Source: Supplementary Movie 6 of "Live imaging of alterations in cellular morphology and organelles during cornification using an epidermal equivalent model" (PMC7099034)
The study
The authors grow a layered human epidermis in culture from normal human keratinocytes and film it live in 3D with a two-photon microscope, to follow granular cells, the living cells just under the stratum corneum, as they turn into corneocytes (cornification).

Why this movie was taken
It looks at mitochondria and autophagosomes together in granular cells of an untreated model. Blue is Hoechst 33258 (nuclei), green is CYTO-ID (autophagosomes), red is TMRE, a reversible dye that accumulates in polarized mitochondria. There is no separate cell-shape dye. Right: a face-on view above and a vertical section below. Left: apparently an enlargement of the white box. One frame every 2 min, printed clock 0 to 64 min; z-step 0.6 µm. The length of the scale bar is not stated for the movie.

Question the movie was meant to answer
How do the mitochondrial and autophagosome signals in granular cells behave over time, do they overlap, and how does this relate to any change in the cell or nucleus?

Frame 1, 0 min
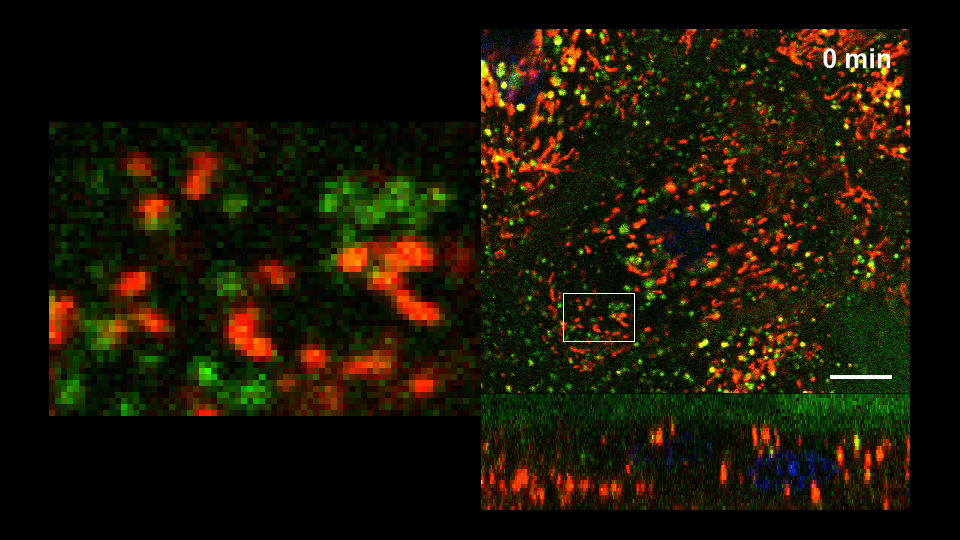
This is the top of a cultured human epidermis, where keratinocytes move upward, flatten into granular cells and finally cornify: they break down nucleus and organelles, crosslink a protein envelope and join the stratum corneum as dead corneocytes. How mitochondria are removed is less clear. Autophagosomes can enclose them (mitophagy), but mitochondria could also depolarize first and be cleared by other means. TMRE stays only where the inner membrane holds its potential, so its loss would report depolarization and not necessarily destruction of the organelle.

The large central granular cell is still alive and energized. Its mitochondria hold TMRE as many separate short rods and dots around a faintly Hoechst-stained nucleus, whereas some neighbours have longer, branched mitochondria. These neighbours may lie at another depth or an earlier stage; the short forms may reflect fission, or tubules cut by the optical plane. CYTO-ID vesicles are scattered through the same cytoplasm. In the boxed region most lie apart from mitochondria, though a cluster abuts a few, and overlap at this resolution does not prove engulfment. Several neighbours contain vesicles with both signals. In the vertical section, nuclei and mitochondria sit beneath a diffuse CYTO-ID band, probably stratum corneum. Cornification is not yet evident.

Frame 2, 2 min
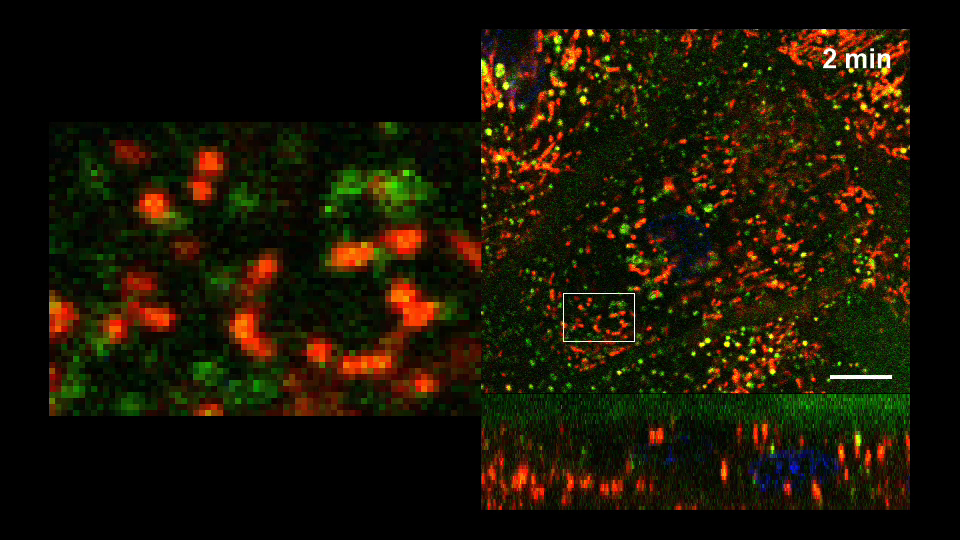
The granular cell's mitochondria remain polarized but are mobile, rearranging within two minutes while keeping their TMRE. In the boxed cytoplasm, a group that looked joined now has a gap between its upper rods and a compact body below them. On the opposite side, two separate mitochondria are now linked by a faint TMRE bridge, and another dim bridge joins the compact body to its lower neighbour. Fission and fusion could produce this, but so could mitochondria sliding past each other or tilting through the optical plane, and one interval cannot tell these apart.

The adjacent CYTO-ID cluster changes shape but stays in place, and the mitochondria have not moved into it. A weak TMRE spot now overlaps its edge, which is too faint to call engulfment. So the contacts seen at the start are probably mostly chance proximity in crowded cytoplasm. The nucleus is still faintly stained, with no sign yet of cornification.

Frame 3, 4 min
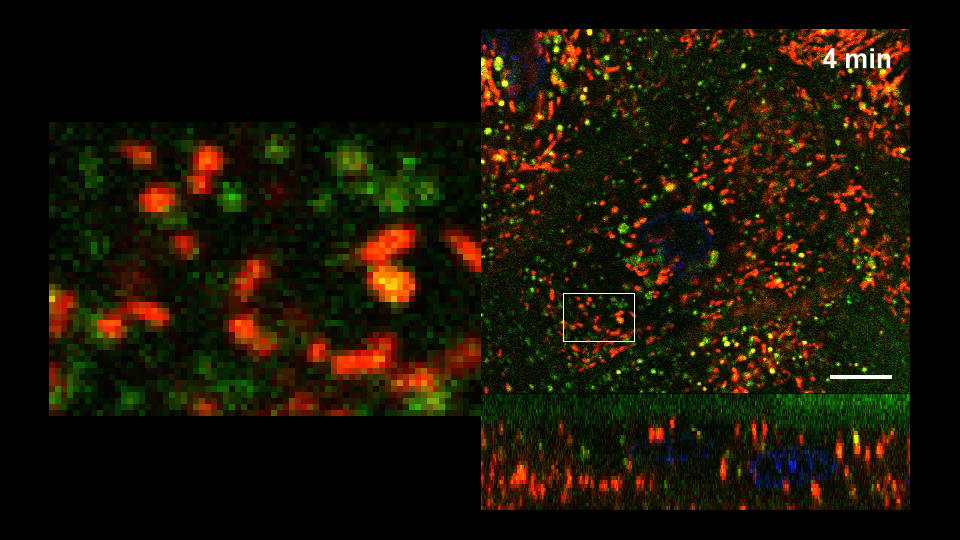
The granular cell keeps reshuffling polarized mitochondria, and the gap noted at 2 min has closed. Where two upper rods lay side by side there is now one tilted rod, its lower end touching the compact body. The rods may have fused, or one may have slipped over the other or out of the plane. The body's dim link to its lower neighbour is gone, and the bridge on the opposite side is fainter, so such links are short-lived and weak evidence for fusion.

The compact body now carries CYTO-ID signal over bright TMRE, the clearest overlap so far in the box. A vesicle passing above or below, or early engulfment, could explain it, as could spillover from strong TMRE; the mitochondrion is still polarized. Meanwhile the CYTO-ID cluster has loosened into separate puncta, so it was probably several vesicles.

Hoechst outlines the central nucleus more clearly, perhaps from a small depth shift; the nucleus remains intact.

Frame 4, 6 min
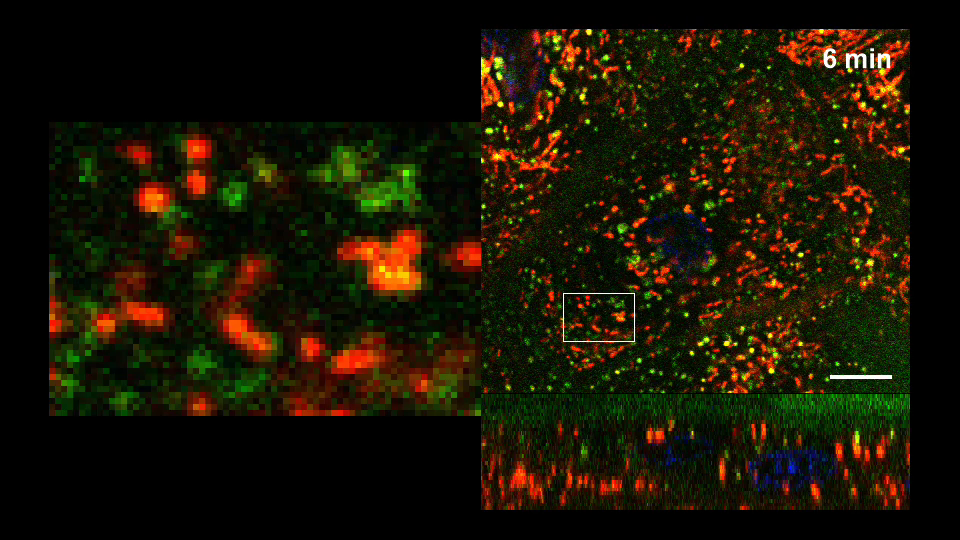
The granular cell keeps its mitochondria polarized, and CYTO-ID signal stays on the compact mitochondrial body for a second frame. The signal now lies mainly along the body's lower part, while the two TMRE-bright arms above show much less. A vesicle held against the mitochondrion, or early engulfment, is therefore somewhat likelier than a chance crossing, though saturated TMRE leaves spillover possible. If this is mitophagy, it has begun without visible loss of potential.

The single tilted rod seen at 4 min has become two arms joined to this body, so overlap or tilting now explains it better than lasting fusion. Across the box, two touching mitochondria have separated. In the pair beside them, the upper rod has dimmed while the lower stays bright. That could be local depolarization, but a slight move out of focus is as likely.

The loosened CYTO-ID puncta have drawn together again, apart from the compact body. The nucleus remains in place, and the cell is not yet cornifying.

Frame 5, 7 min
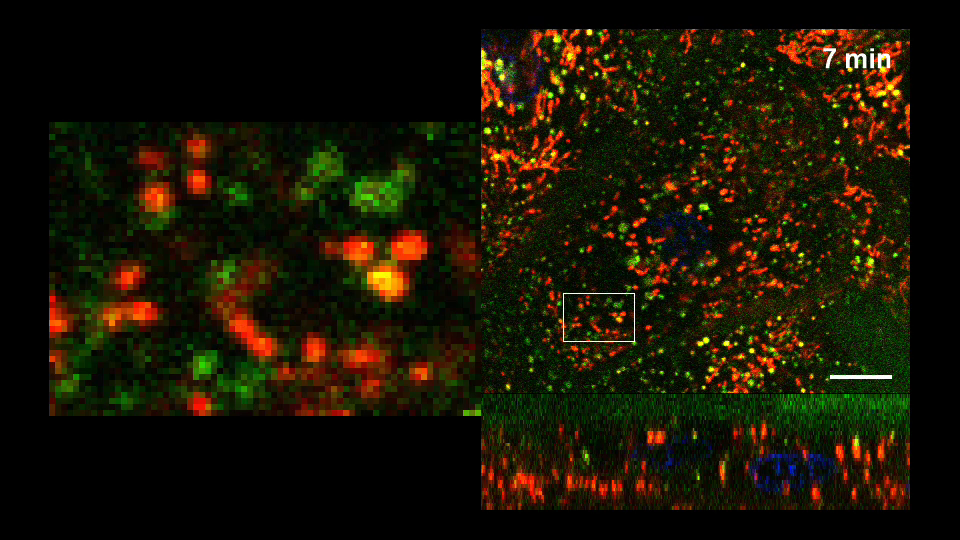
The granular cell now shows CYTO-ID confined to one polarized mitochondrion, or to a vesicle sitting on it. The joined structure of 6 min has resolved into three bodies: two upper ones bright in TMRE with little CYTO-ID, and a lower one carrying both signals. Because the upper pair is comparably bright in TMRE, simple spillover is now a weaker explanation. The third consecutive frame of overlap favours a persistent association, possibly early mitophagy, but cannot show an enclosing membrane. The separation could be fission that isolates a piece for autophagy, though three touching mitochondria drifting apart would look the same.

Across the box, the dim upper rod has not recovered, and a CYTO-ID spot lies beside its outer end. Elsewhere one faint mitochondrion brightens while another fades, so focus shifts still explain such dimming well. The free CYTO-ID cluster has drawn into two rounder groups without TMRE. The nucleus persists.

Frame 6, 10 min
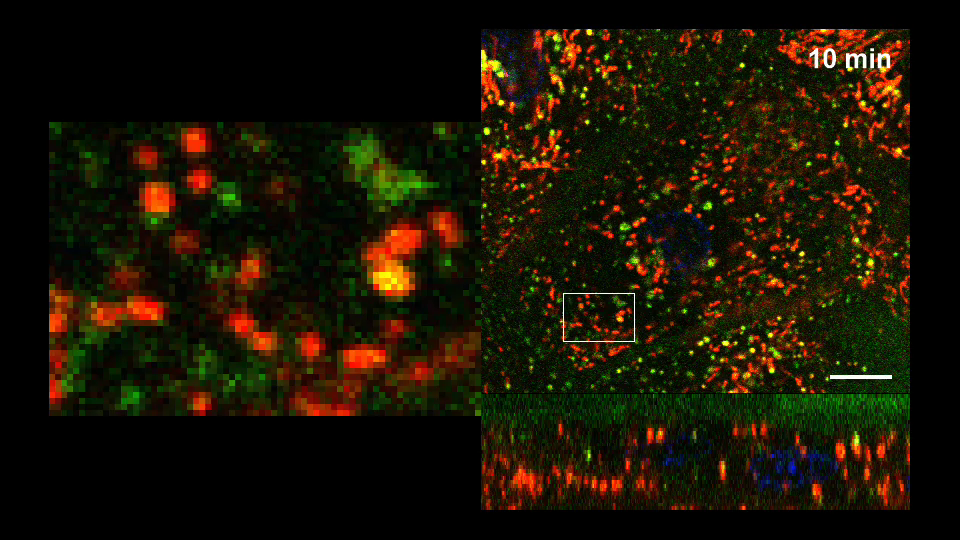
The CYTO-ID association with one polarized mitochondrion has now lasted about six minutes, through another rearrangement of its neighbours. The compact body has barely moved and keeps both signals, while the upper pair has been replaced by a tilted TMRE rod touching it, with a further mitochondrion lying just outward. The two may have joined, or one may have moved outward as another took its place; the gap between frames hides which. Either way, the CYTO-ID has not spread into the rod, so it probably marks a vesicle bound to this one organelle. TMRE has not fallen, so degradation inside an acidified compartment is not evident.

Elsewhere in the box, the long curved mitochondrion now appears as a short rod and a separate brighter piece where its faint end lay. Fission or tilting through the plane could explain this. The free CYTO-ID groups have rejoined without gaining clear mitochondrial signal. The nucleus persists, and the granular cell as a whole stays energized.

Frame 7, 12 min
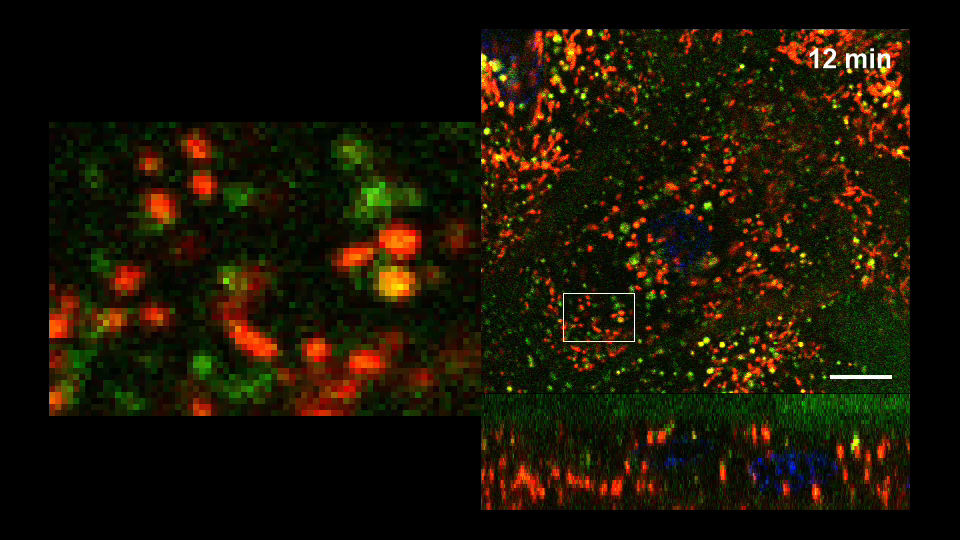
The granular cell keeps CYTO-ID on the same compact mitochondrion, now about eight minutes after the overlap first appeared, while that mitochondrion's partners let go. The tilted rod that touched it at 10 min has given way to two TMRE-bright pieces, an oval and a short rod reaching sideways, with a narrow gap between them and the compact body. The body has rounded up and holds both signals, while the oval beside it carries little CYTO-ID. Detachment without sharing the signal strengthens the idea of a vesicle attached to, or forming around, one organelle. Its slightly lower brightness is within frame-to-frame variation, so depolarization is not shown.

Across the box, the short rod of the curved mitochondrion is again continuous, with a faint TMRE tail leading toward the piece that looked separate at 10 min. The break was therefore probably tilt through the plane rather than fission. That piece has dimmed beside a brighter CYTO-ID spot, but one frame cannot separate early mitophagy from a focus change. The free CYTO-ID cluster has split again, and the nucleus persists.

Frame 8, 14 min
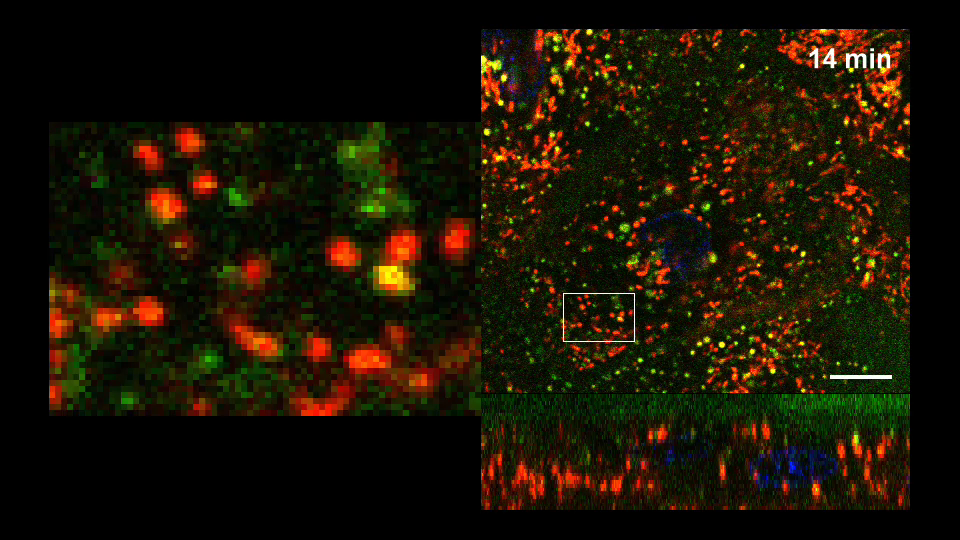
The CYTO-ID signal on the compact mitochondrion has strengthened without loss of TMRE, about ten minutes after the overlap began. The oval mitochondrion now touching it is also bright in TMRE but carries little CYTO-ID, so spillover alone is unlikely. A growing or better-focused vesicle against a still polarized mitochondrion would fit. So would a single vesicle that emits in both channels, through autofluorescence or uptake of both dyes, so mitophagy remains unproven.

The short rod beside this pair has moved away and now looks round, probably by tilting, and an outer mitochondrion dim at 12 min is bright again. Across the box, the piece that had dimmed beside a CYTO-ID spot has brightened in TMRE while that spot has faded, which weakens the early mitophagy reading there and favours a focus change. Its tail to the rod is again barely visible.

The nucleus has a clearer Hoechst outline, likely from depth, and shows no sign of breakdown.

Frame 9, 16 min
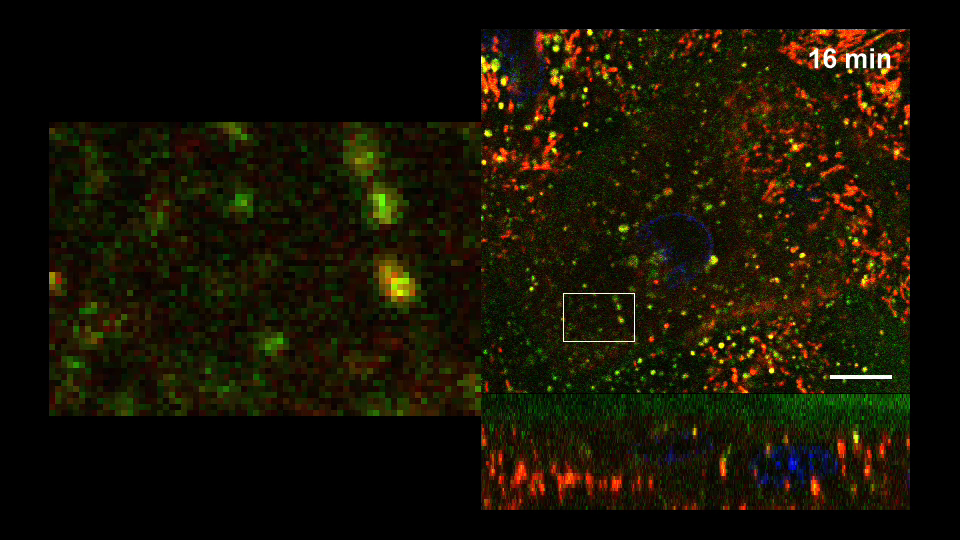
The granular cell's mitochondria lose their membrane potential together, within one two-minute interval. TMRE vanishes from nearly all the rods and dots around the nucleus and a weak haze is left in the cytoplasm, as expected if released dye spreads. Neighbours in the same plane stay bright, and in the vertical section only the upper mitochondria disappear, so neither focus nor bleaching explains this. A cell-wide trigger is likely, perhaps calcium-driven permeability transition or plasma-membrane depolarization; in mouse granular cells, a calcium rise is known to precede death. The organelles themselves may persist unseen.

CYTO-ID vesicles remain and did not surge or engulf mitochondria beforehand, so mitophagy cannot account for the abrupt loss. The compact body keeps both signals, as do other vesicles, so my reading of it as a polarized mitochondrion was probably wrong: it is more likely a vesicle retaining both dyes, or autofluorescent. The nucleus keeps a sharp Hoechst rim, so depolarization precedes its breakdown and is the first visible sign of cornification.

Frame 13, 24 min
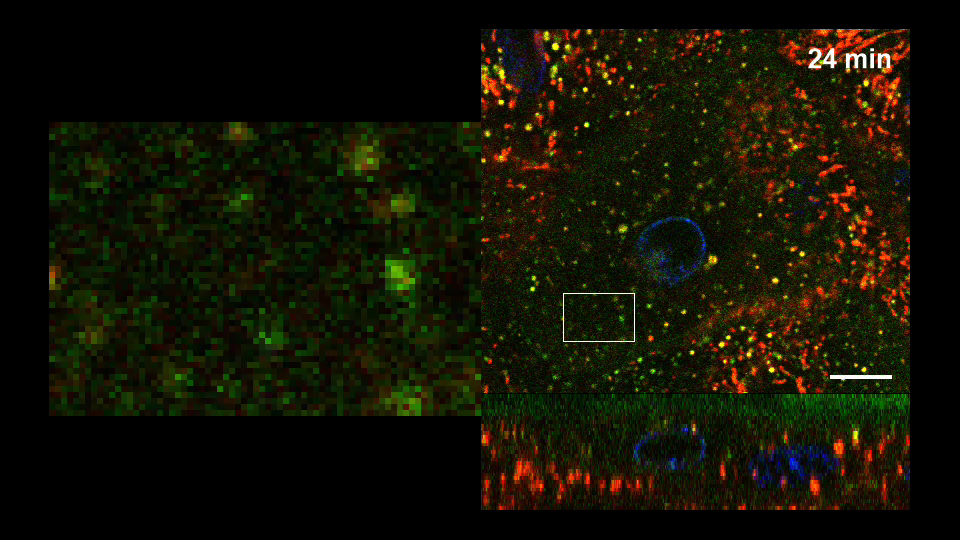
The granular cell does not regain its mitochondrial potential, and its nucleus now rounds up. No TMRE-positive rods return over eight minutes, and the cytoplasmic haze thins gradually, as if released dye is leaving the cell, so this is not a brief flicker. Neighbours stay energized.

In the vertical section the nucleus becomes about 40% taller, mostly between 18 and 22 min, and narrows by about a tenth, while the deeper neighbouring nucleus keeps its height. Swelling, or release of tension that had held it flat, could explain this. Its Hoechst rim also grows brighter and more continuous. The section spans the whole depth of the nucleus and its total signal there rises by more than half, so a shift in depth is not enough; easier dye entry or rearranged peripheral chromatin is likelier. The nuclear outline is unbroken, so this is remodelling rather than breakdown.

CYTO-ID vesicles persist nearly in place without multiplying, which again argues against a late burst of autophagy. The compact body loses much of its TMRE signal, mostly by 18 min, but keeps CYTO-ID. Stable autofluorescence therefore fits it less well than I suggested at 16 min; it probably held releasable dye.

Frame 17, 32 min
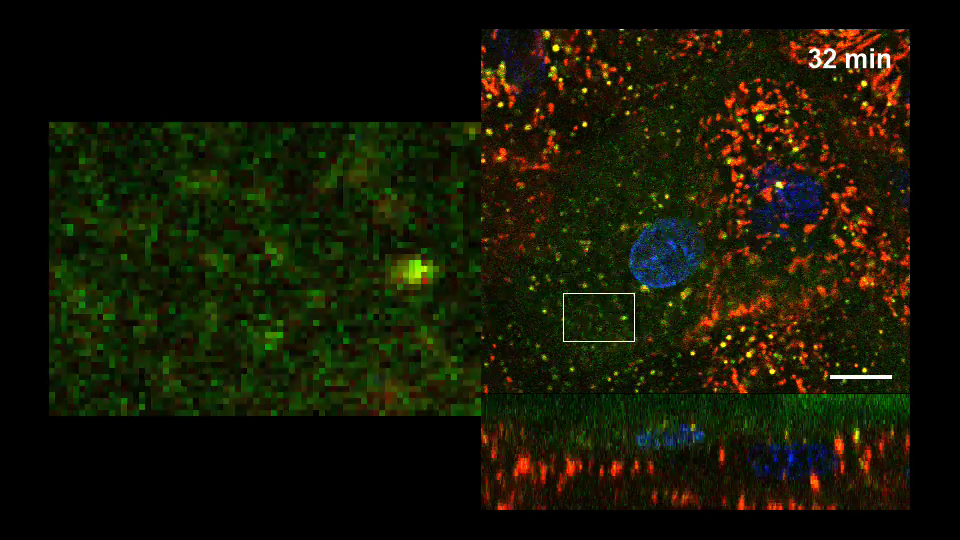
The depolarized granular cell now appears to collapse in height, starting about 12 minutes after losing its TMRE signal. Its nucleus keeps a similar width face-on, but in the vertical section its lower edge rises and it loses about half its height by 32 min, nearly all after 28 min. Living mitochondria beneath the cell also rise, by roughly 2 µm if the section is drawn to scale, so the whole cell is probably thinning, likely through volume loss, while the layer below follows it up. Without a shape dye, this remains inferred.

As it thins, its diffuse CYTO-ID signal rises by about half and the TMRE haze rises slightly, while other cells do not brighten. Concentration of the remaining contents would fit; leakage from vesicles could add to it, but most CYTO-ID puncta are still present across the cell, with fewer in the box. No autophagic burst accompanies the collapse.

The energized mitochondria and second nucleus appearing beside the dying cell belong to a deeper neighbour entering the plane, and are not recovery of potential. Hoechst now fills the nucleus face-on, probably because the plane grazes a flattened nucleus, though chromatin redistribution or further dye entry may contribute; its outline still holds.

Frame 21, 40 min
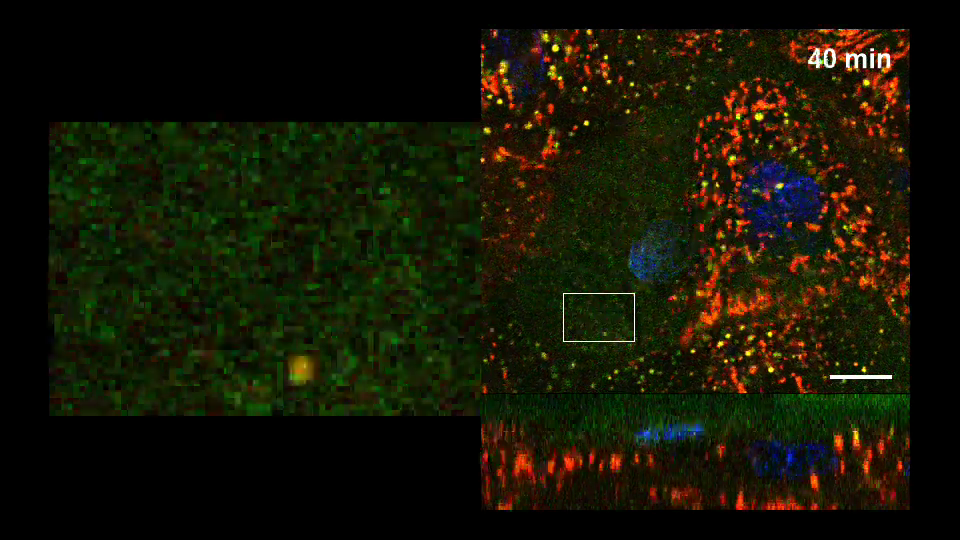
The dying granular cell completes its rapid collapse early in this interval. In the vertical section its nucleus is already a flat, slightly tilted plate beneath the stratum corneum by 33 min, at little more than a third of its height at 24 min, and it hardly thins further. The Hoechst band brightens while its width and total signal change little, as expected if the same DNA is packed into less height. Face-on, the nucleus fades from the side facing the energized neighbour, but this side is the higher end of the plate, so it has probably risen above the plane rather than been degraded.

The neighbour's mitochondria and nucleus fill more of the plane, consistent with living cells taking up the space left below. In the dying cell, many CYTO-ID puncta fade between 33 and 38 min, after the diffuse signal has risen and while it stays high. Vesicles breaking down or losing their dye would fit this order, but puncta carried above the plane with the collapsing cytoplasm would look the same. The boxed vesicle fades by 38 min, while another carrying both signals appears elsewhere from 36 min, perhaps in the cell beneath. Neither shows late mitophagy, and no potential returns.

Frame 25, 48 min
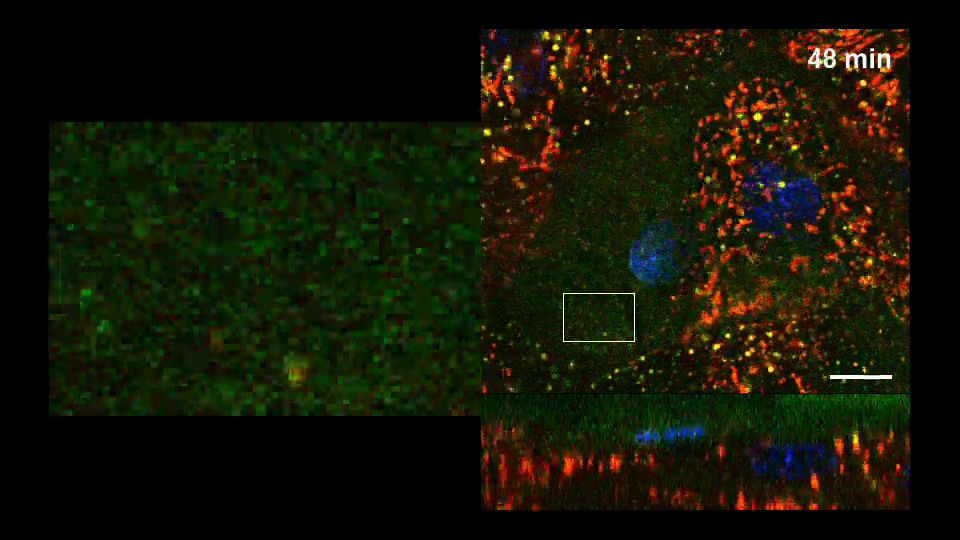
The collapse of the dying granular cell has largely run its course: after the rapid thinning between 28 and 36 min, its nucleus now stays a flat, slightly tilted plate, with little further change in thickness or height in the vertical section. Most of the volume loss was therefore probably a brief phase, leaving slower steps such as DNA degradation still to come.

Face-on, Hoechst returns to much of the faded side of the nucleus from 42 to 46 min, then recedes slightly at 48 min. Degraded DNA would not come back, so this supports a tilted plate shifting slightly through the plane, with most of its DNA still present.

TMRE stays absent from the dying cell 32 minutes after the loss, while the energized neighbour keeps its mitochondria and nucleus, so depolarization has not spread to it. In the box, the vesicle carrying both signals dims after 40 min but stays in place, with no new CYTO-ID accumulation around it.

